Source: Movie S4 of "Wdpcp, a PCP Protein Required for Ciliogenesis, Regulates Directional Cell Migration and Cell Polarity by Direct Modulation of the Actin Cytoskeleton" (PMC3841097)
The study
The authors examine what Wdpcp, a planar cell polarity effector, does in cilia and in cell polarity. They use mutant mice, cells cultured from them, and zebrafish embryos in which wdpcp is knocked down with a morpholino (MO) against its initiation codon, injected at the one-cell stage.

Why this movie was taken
It is part of the examination of motile cilia in zebrafish. It is videomicroscopy of the pronephric (embryonic kidney) duct in living embryos. Six horizontal strips are stacked: the top one is labelled 10 ng Control MO (standard control morpholino), the bottom five are bracketed as 10 ng Wdpcp MO. The image is greyscale, apparently transmitted light, with no fluorescent marker named. Black corners in some strips are image edges. The white scale bar is at lower right; its length is not given. Embryo age, frame interval and playback speed are not stated, and no clock is printed.

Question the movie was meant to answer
How do the cilia in the pronephric duct move in control and wdpcp morpholino-injected embryos?

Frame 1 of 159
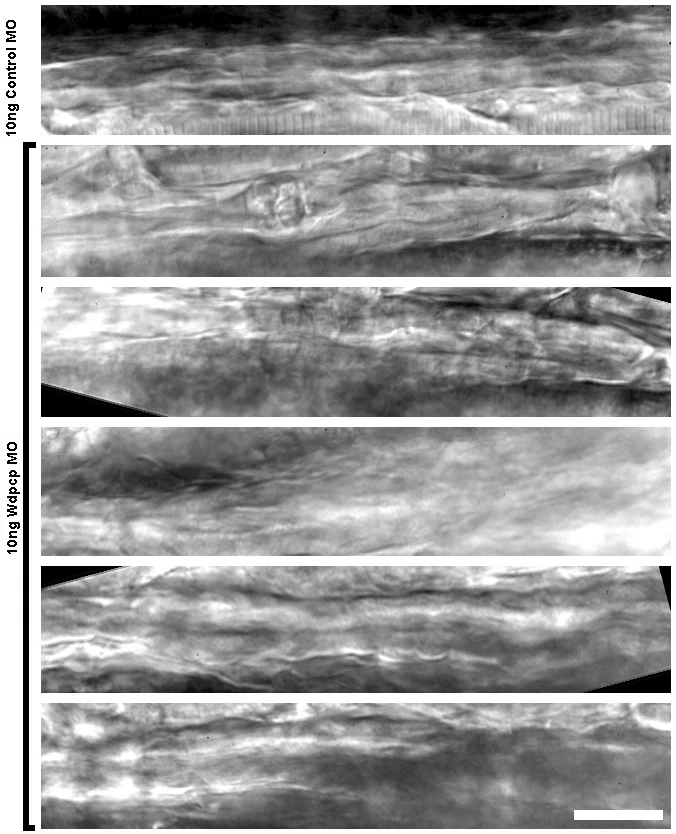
The pronephric duct is a simple epithelial tube that carries filtrate along the trunk to the cloaca. In zebrafish generally, its lining includes single-ciliated transporting cells and multiciliated cells, whose motile cilia lie along the lumen and beat by dynein-driven sliding of axonemal microtubules, helping to push fluid tailward. When these cilia are missing or beat poorly, fluid can back up and the tubule can swell into cysts. Wdpcp could matter in two ways: by helping build the cilium, or by helping orient and anchor its base through planar polarity and the cytoskeleton. The knockdown therefore tests whether cilia still form, beat, and beat together.

Here the tissue is living and unlabelled, so only refractive differences separate duct walls, lumen and neighbours. In the control, long tissue borders run along the trunk beside finely cross-striated tissue, probably the sarcomeres of axial muscle. The five morphants also have elongated, duct-like borders, and one contains a rounded, compartmented body, possibly a cell cluster, that I cannot identify. Fine lengthwise threads in several strips could be cilia or membrane folds. A still frame cannot separate these, nor reveal beating; rhythmic movement within the lumen will be the test.

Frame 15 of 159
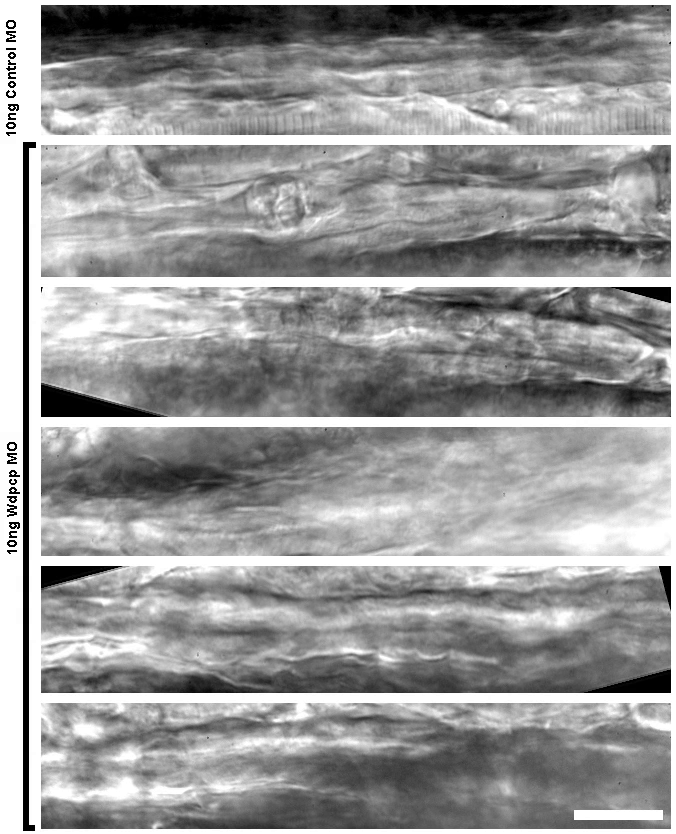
Motile cilia are beating in the pronephric duct of the control, driven presumably by axonemal dynein: a curved shaft or tuft in the lumen arches, flattens and arches again, passing the same phase near frames 5 and 12, so one beat takes about 7 frames. The walls and the striated tissue beside them hold still, so neither muscle nor drift causes this.

Morphants beat too. In the fourth, a fine shaft slants across the lumen and sweeps toward the opposite wall over frames 7-11. In the fifth, a dark bend returns at frames 3 and 10. In the third, the thread below the dark patch is bowed at frames 3-4, gives way to shafts sloping beneath it at 7-9, and is straight again by 10-12. Wdpcp knockdown has therefore not abolished ciliary motion, although residual Wdpcp could explain that.

Beats are counted in frames because the frame interval is unstated; if the camera caught less than one frame per true beat, these apparent periods would mislead. The fourth morphant's long wavy borders do not move and are probably walls or folds.

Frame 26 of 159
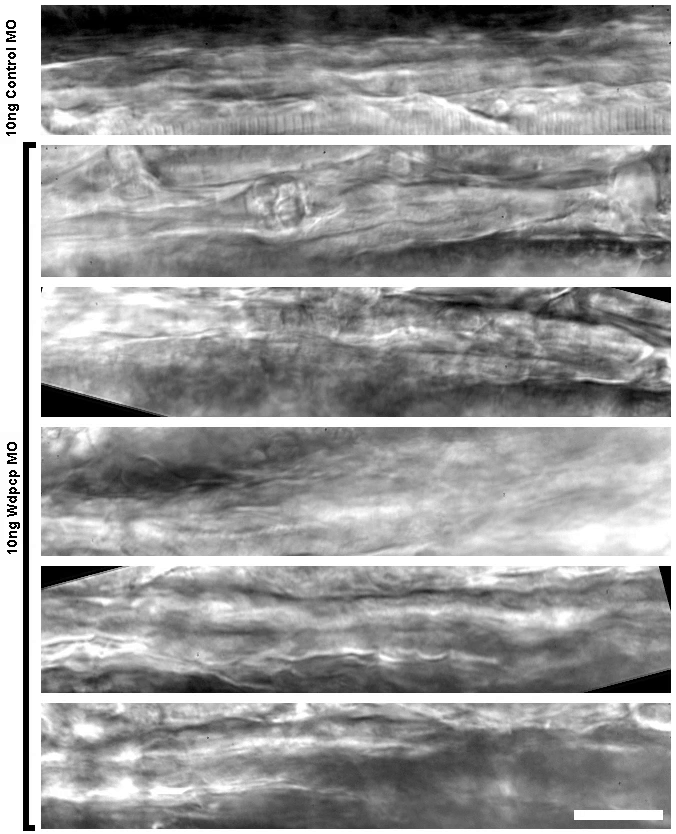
The control cilia send bends along the duct one after another, as a travelling wave. Each bend advances about 0.06 of a scale-bar length per frame and the next follows about 0.45 of a bar behind, so every point in the group is displaced about once per 7 frames, near frames 19 and 27 for the strongest one. A bend that runs along the shaft is what dynein-driven sliding of axonemal doublets produces, and in other zebrafish work coordinated pronephric cilia make just such a sinusoidal wave (PMC7112233).

The third morphant's group below the dark patch also completes a stroke around frame 18, more slowly, at about 9 frames per beat. The thread's fading and return is thus part of a beat cycle, not flicker, and a static membrane fold would not repeat on that schedule. The fourth morphant's sweep recurs at frame 17 and its next is just beginning by frame 26. Axonemal motors therefore work in these morphants, though flow itself is not visible without particles in the lumen.

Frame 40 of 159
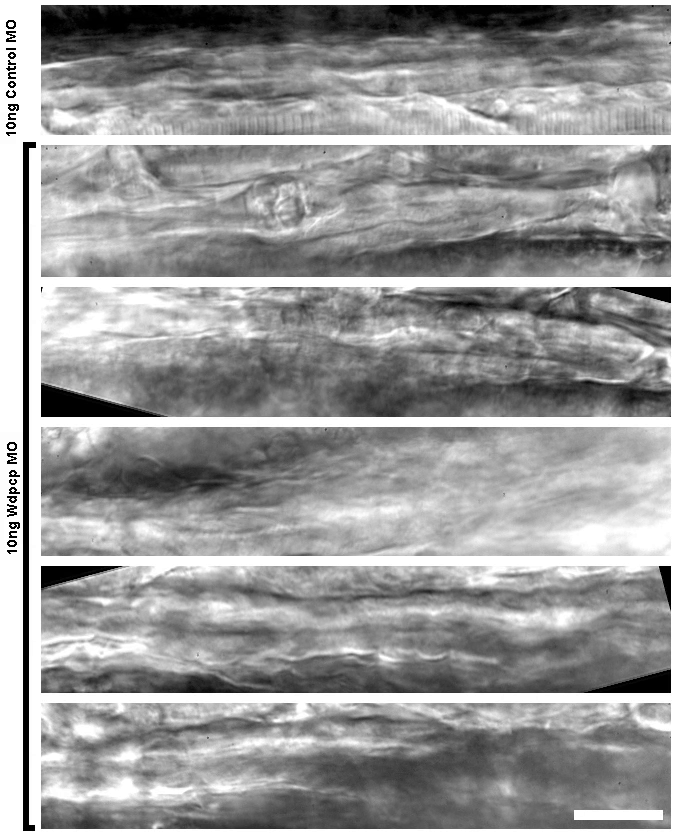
The first morphant's duct contains beating cilia as well, in two stretches: one close beside the rounded body and one farther along the lumen. In the farther stretch a small bright segment flashes at frames 27-29 and again at 34-36, about one beat apart, between walls that do not move. Neighbouring cilia there keep different times, about 6 frames per beat at one end of the group and 7-8 at the other, so their pattern looks less regular than the control's. That could mean the cilia are poorly coupled to one another, or simply that several overlapping shafts lie slightly out of focus.

The control goes on beating, near frames 27, 34 and 41, and the third morphant near 28 and 37. The striated tissue beside the control duct keeps its spacing, so muscle is not contracting. The duct outlines also hold steady, but swelling into cysts takes hours, so that says nothing about whether fluid is being driven.

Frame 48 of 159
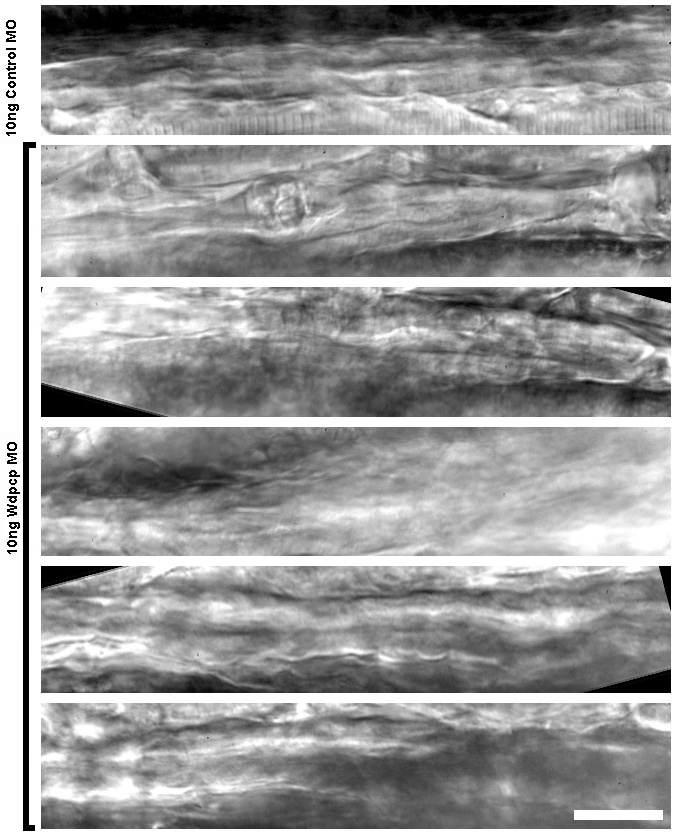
The fifth morphant's strongest ciliary group beats at nearly the same apparent rate as the control's, about 7.3-7.4 frames per beat. In this short stretch each completes roughly one cycle: the control passes its bend near frame 41 and is returning to it by 48, while the morphant does so near frame 47. Its bend also travels along the duct as an orderly wave, so in this embryo both the motor and the local coordination look intact.

The third morphant's threads keep nearly the same lines between strokes because cilia are tethered at the base and lie lengthwise in a narrow lumen. They need not be caught in wildly different poses to be beating; their slower cycle comes round again near frame 46. The walls, the striated tissue and the first morphant's rounded body stay in place throughout, which confines the motion to the lumen.

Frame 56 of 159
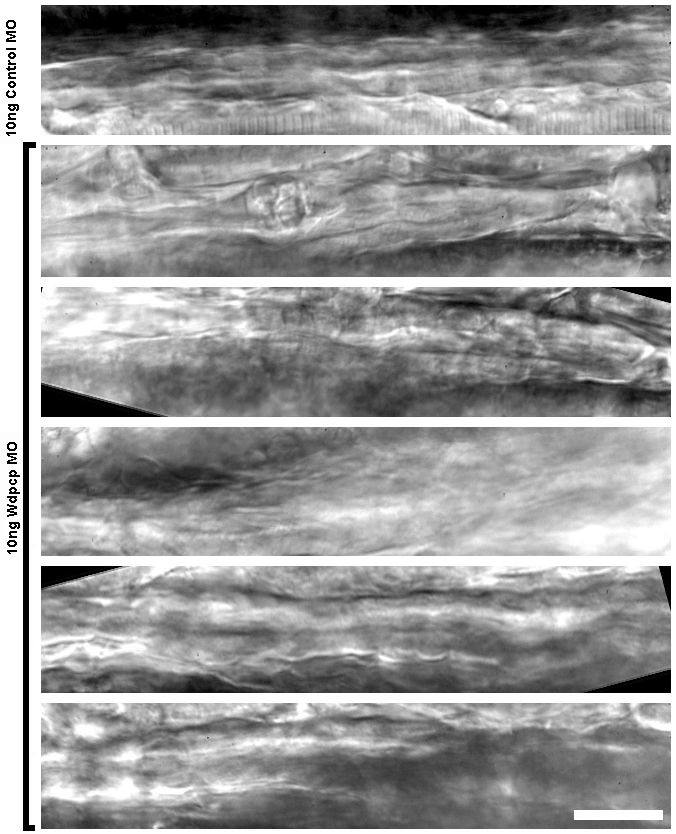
The second morphant shows the faintest beating of the six embryos. A few short segments in its lumen darken and lighten rhythmically, with different groups taking about 7, 8 and 9 frames per beat; one passes its peak near frame 49 and another near frame 54. The change is small, well under half the control's, and I cannot follow a shaft across the lumen. Its cilia may be fewer, shorter or making smaller strokes, but the tissue here is strongly textured and the cilia may simply lie outside the focal plane, so weak contrast should not be read as weak motility.

The control continues its travelling bend, near frames 49 and 56. The fourth morphant's shaft makes a sweep that begins near frame 50, and its wavy borders keep every curve beside it. That contrast within one duct separates the two structures: the borders are walls or folds, and the slanting shaft in the lumen is a cilium or tuft.

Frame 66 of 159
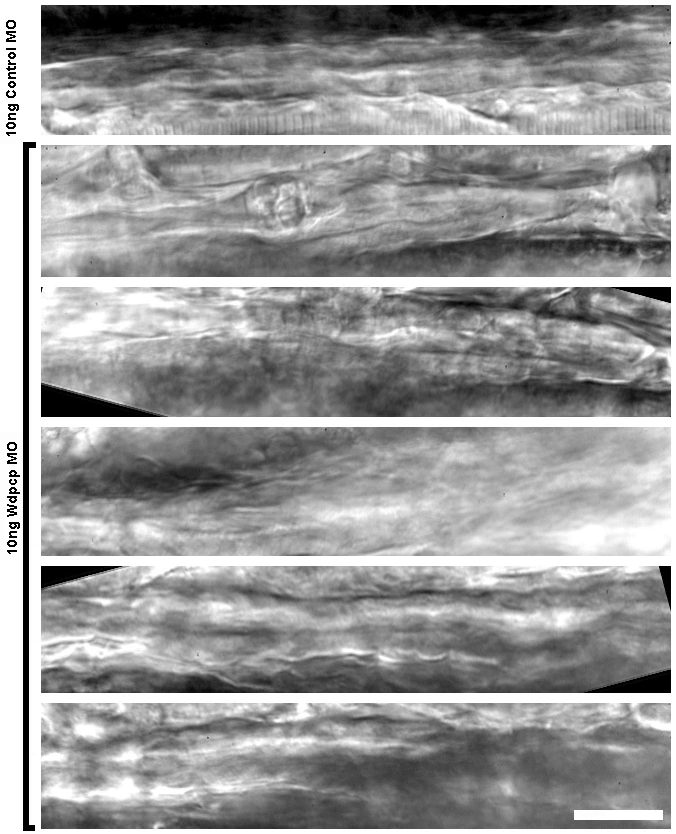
The third morphant's cilia beat in separate groups that keep their own rates. The group at and just below the short thread takes about 9 frames per beat and passes its stroke near frame 64, so the thread's thinning and apparent splitting come from shafts swinging down beneath it. A second group, farther along past the tapering end of the dark patch, takes about 8 frames and peaks near frames 57 and 64. Neighbouring borders keep their contrast, which rules out a focus change over the whole field.

Different rates in adjoining groups suggest that each cell or tuft sets its own rhythm and that the groups are not locked together. That is not peculiar to knockdown, because the control duct also has two strong groups with slightly different periods, about 7.4 and 6.9 frames. Local orderly waves with slow slippage between groups may therefore be the normal state. Whether Wdpcp loss adds to the slippage cannot be told from one control.

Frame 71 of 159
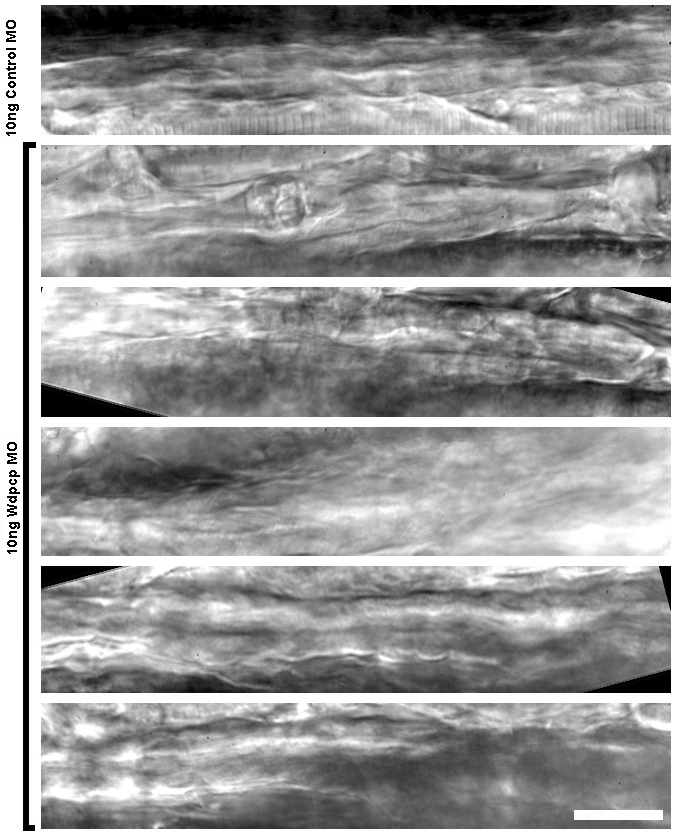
The cilia are caught within part of one beat, because this stretch is shorter than a full cycle. The control's bend passes its usual place near frame 70 and the fifth morphant's near frame 68. In the third morphant the thread below the dark patch lies long and straight by frames 70-71, the part of its 9-frame cycle between strokes, so its steadiness here is a pause between swings and not evidence that it is immobile. The fourth morphant's slow shaft is likewise between sweeps, the last having begun near frame 61.

The walls, the striated tissue and the rounded body hold their places. Because no embryo can show a complete slow stroke in so few frames, nothing in this stretch distinguishes morphants from the control.

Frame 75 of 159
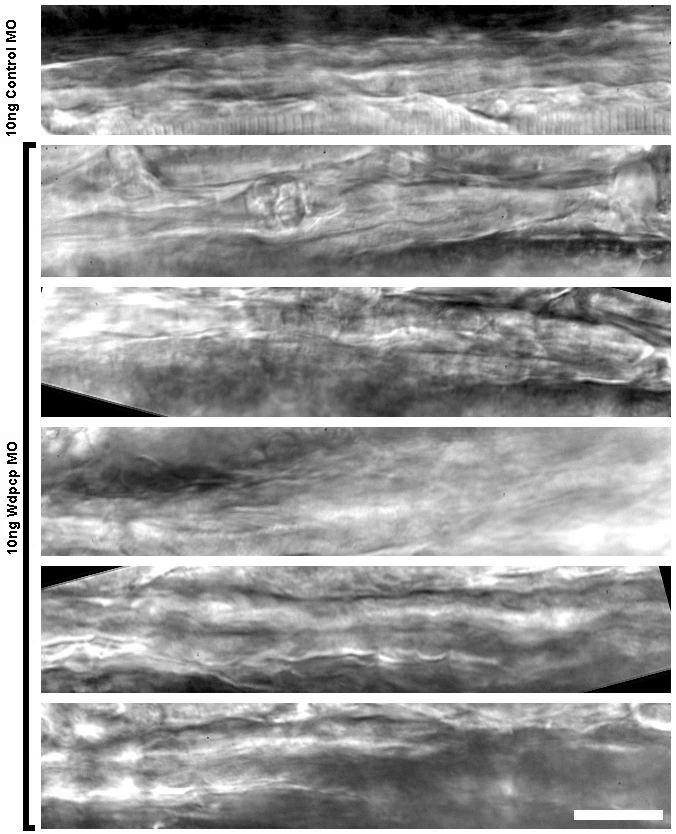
The third morphant's cilia swing through a stroke. The far half of the short thread is still straight at frame 72, then gives way at frames 73-75 to a dark shaft sloping down into the lumen, with finer parallel lines beneath it, while the near half and the adjoining borders stay put. The fixed near end is probably close to where the cilia are anchored. Several parallel shafts moving together suggest a tuft from a multiciliated cell, a cell type known to be present in the zebrafish duct (PMC1781496).

The fourth morphant begins its next sweep near frames 72-73, on time for its 11-frame cycle. In both embryos, then, cilia have formed, lie along the lumen and bend despite the morpholino. That does not show normal flow, which also needs strokes pointing the right way and enough beating cells.

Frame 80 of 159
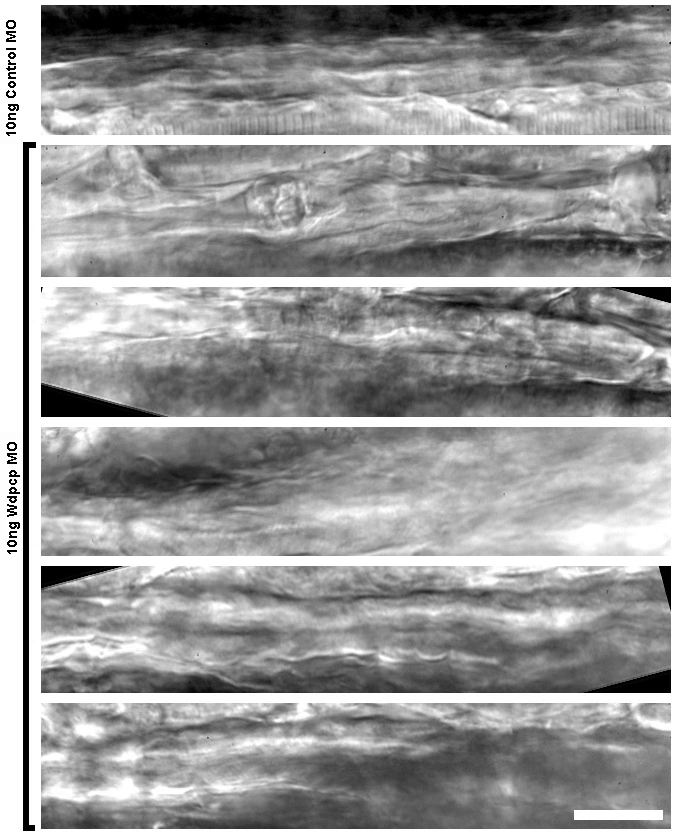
The third morphant's cilia return from their stroke: the far half of the short thread is back as a straight line by frames 76-77 and starts to fade again by frame 80. The sloping seen at frames 73-75 was therefore one phase of a repeating beat, with bending and recovery on about a 9-frame cycle. A fixed membrane fold would not lose and regain its far end while its near end and the walls beside it held steady.

The control's bend passes again near frame 79, and the fifth morphant's near frame 77. Both keep their 7-frame rhythm, so the third morphant's thread group is slower than either if the recordings share a frame rate. Other cilia in the same third morphant beat at about 8 frames, so the slowness is at least partly local to this tuft.

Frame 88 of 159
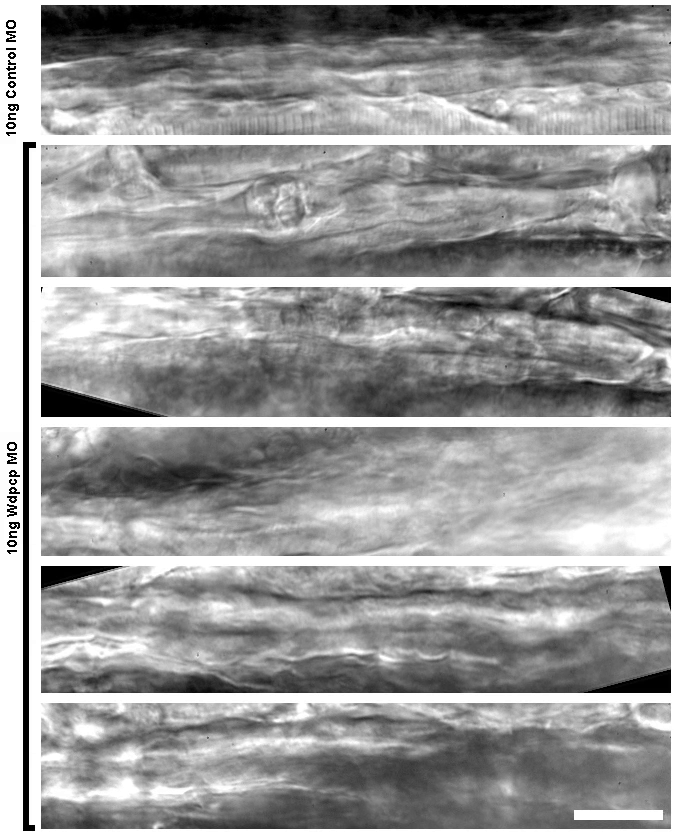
The fourth morphant's cilium or tuft makes its clearest sweep. A pale shaft edged with dark appears slanting across the lumen at frame 83, stands out sharply at 84-85, moves sideways toward the opposite wall at 86-87 and is gone by 88. An active stroke carried by an anchored shaft explains this; a focus change would not move one line across still tissue. The axoneme here therefore bends strongly despite the morpholino.

Its cycle is long, about 11 frames, against about 7 in the control, which passes its bend near frame 86, and in the fifth morphant, which does so near 84. If all strips share one frame rate, this is the slowest-beating group in the movie. Slower beating could come from knockdown, from temperature or from the condition of this embryo. Meanwhile the long wavy borders in the same strip keep their curves, so they are not cilia in motion.

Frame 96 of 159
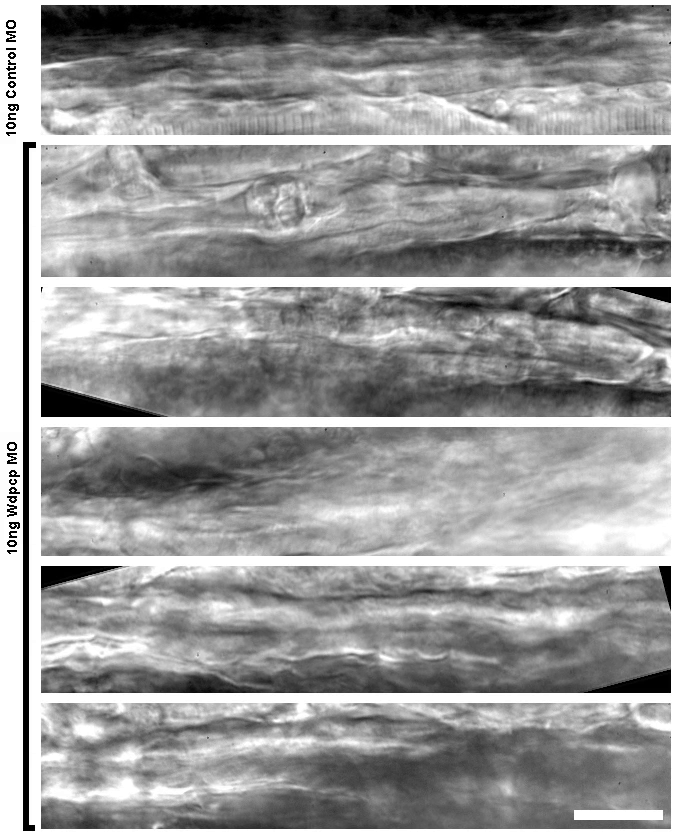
The fourth morphant's cilia keep their rhythm while the visible stroke becomes fainter. Another sweep comes due, about 11 frames after the last, and a shaft can be made out near frames 94-97, but it is shorter and paler than the one around frame 84. Timing that holds while contrast drops suggests that the motor cycle is unchanged and that the shaft is swinging partly out of the focal plane, although a smaller stroke would look the same.

The control passes its bend near frame 93 at full strength, and the third morphant's thread group does so at about the same frame. The beaded line below that thread stays in place as the cilia move above it and may be part of the duct wall. The broad borders do not drift, so the motion remains confined to the lumen.

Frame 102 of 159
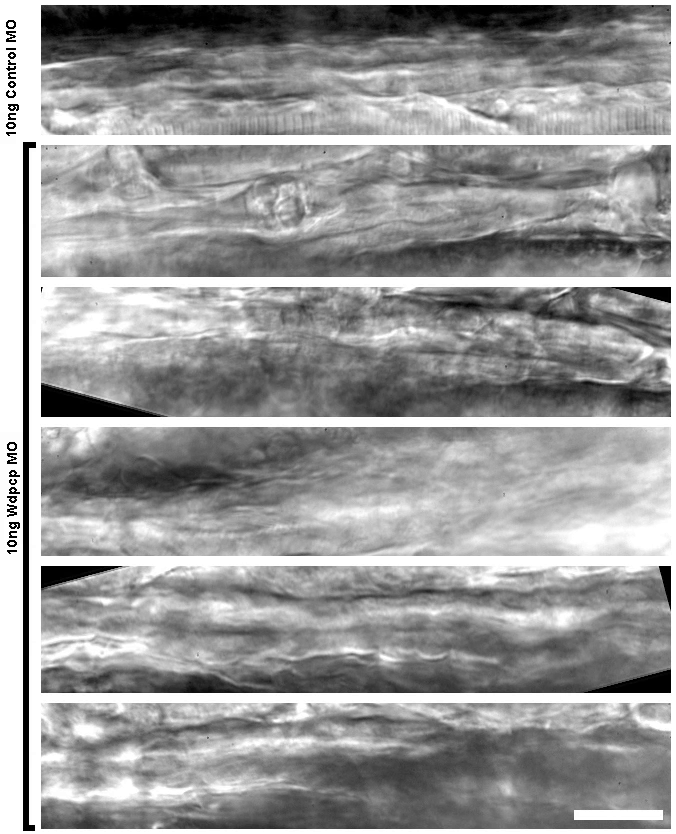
The control's cilia go from arched to sloping, most of one stroke: the dark bend in the strongest group is arched at frame 100, flattens at 101 and by 102 is replaced by a pale and dark shaft slanting up across the lumen. The walls and the muscle-like striations stay fixed around it. This is the control stroke that any morphant should be judged against.

The control's second strong group, farther along the duct, passes its own peak near frame 97. Because its beat is slightly shorter, the two groups have by now slipped by about nine-tenths of a cycle since early in the movie. Cilia are thus well ordered within a group but not locked in phase along the whole duct. Coupling probably acts locally, through the fluid and between neighbouring shafts, so a phase difference between distant groups in a morphant would not by itself show loss of planar polarity.

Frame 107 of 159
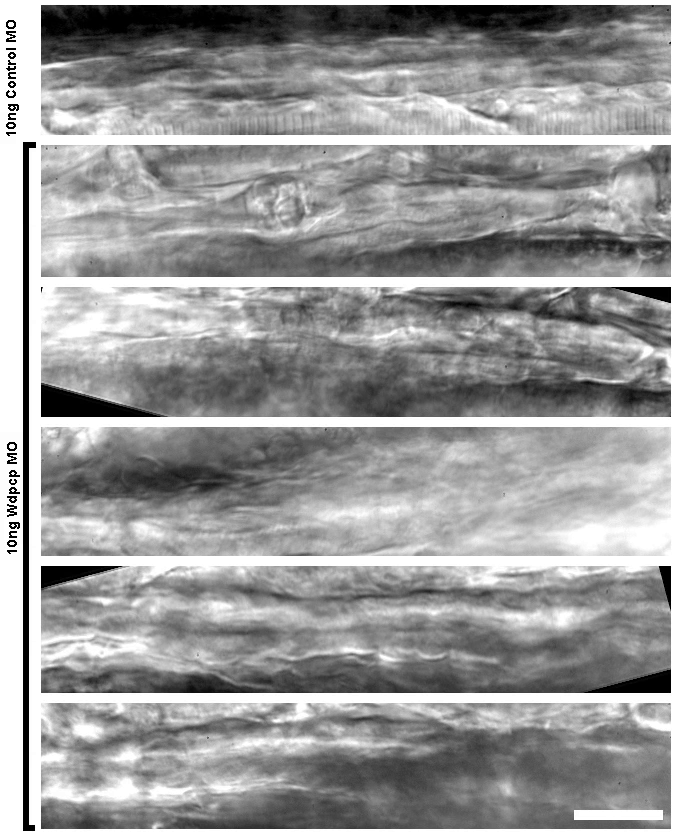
The control's cilia complete the beat that was half done at frame 102: the slanting shaft seen at 103 lifts into a shallow arch at 104-105, and by 106-107 the dark arched bend is back as it was at frame 100. The shape comes round in 6-7 frames through a series of intermediate bends, which supports a real, well-sampled stroke.

The fourth morphant's slow shaft starts a new sweep near frame 107, still on its 11-frame cycle. The fifth morphant's second, weaker group passes its peak near frame 107 and the first morphant's group beside the rounded body does so as well. Such coincidences mean nothing for coordination, since each strip is presumably a separate recording. What can be compared is the regularity within a strip: the control and fifth morphant repeat most evenly, the first morphant least.

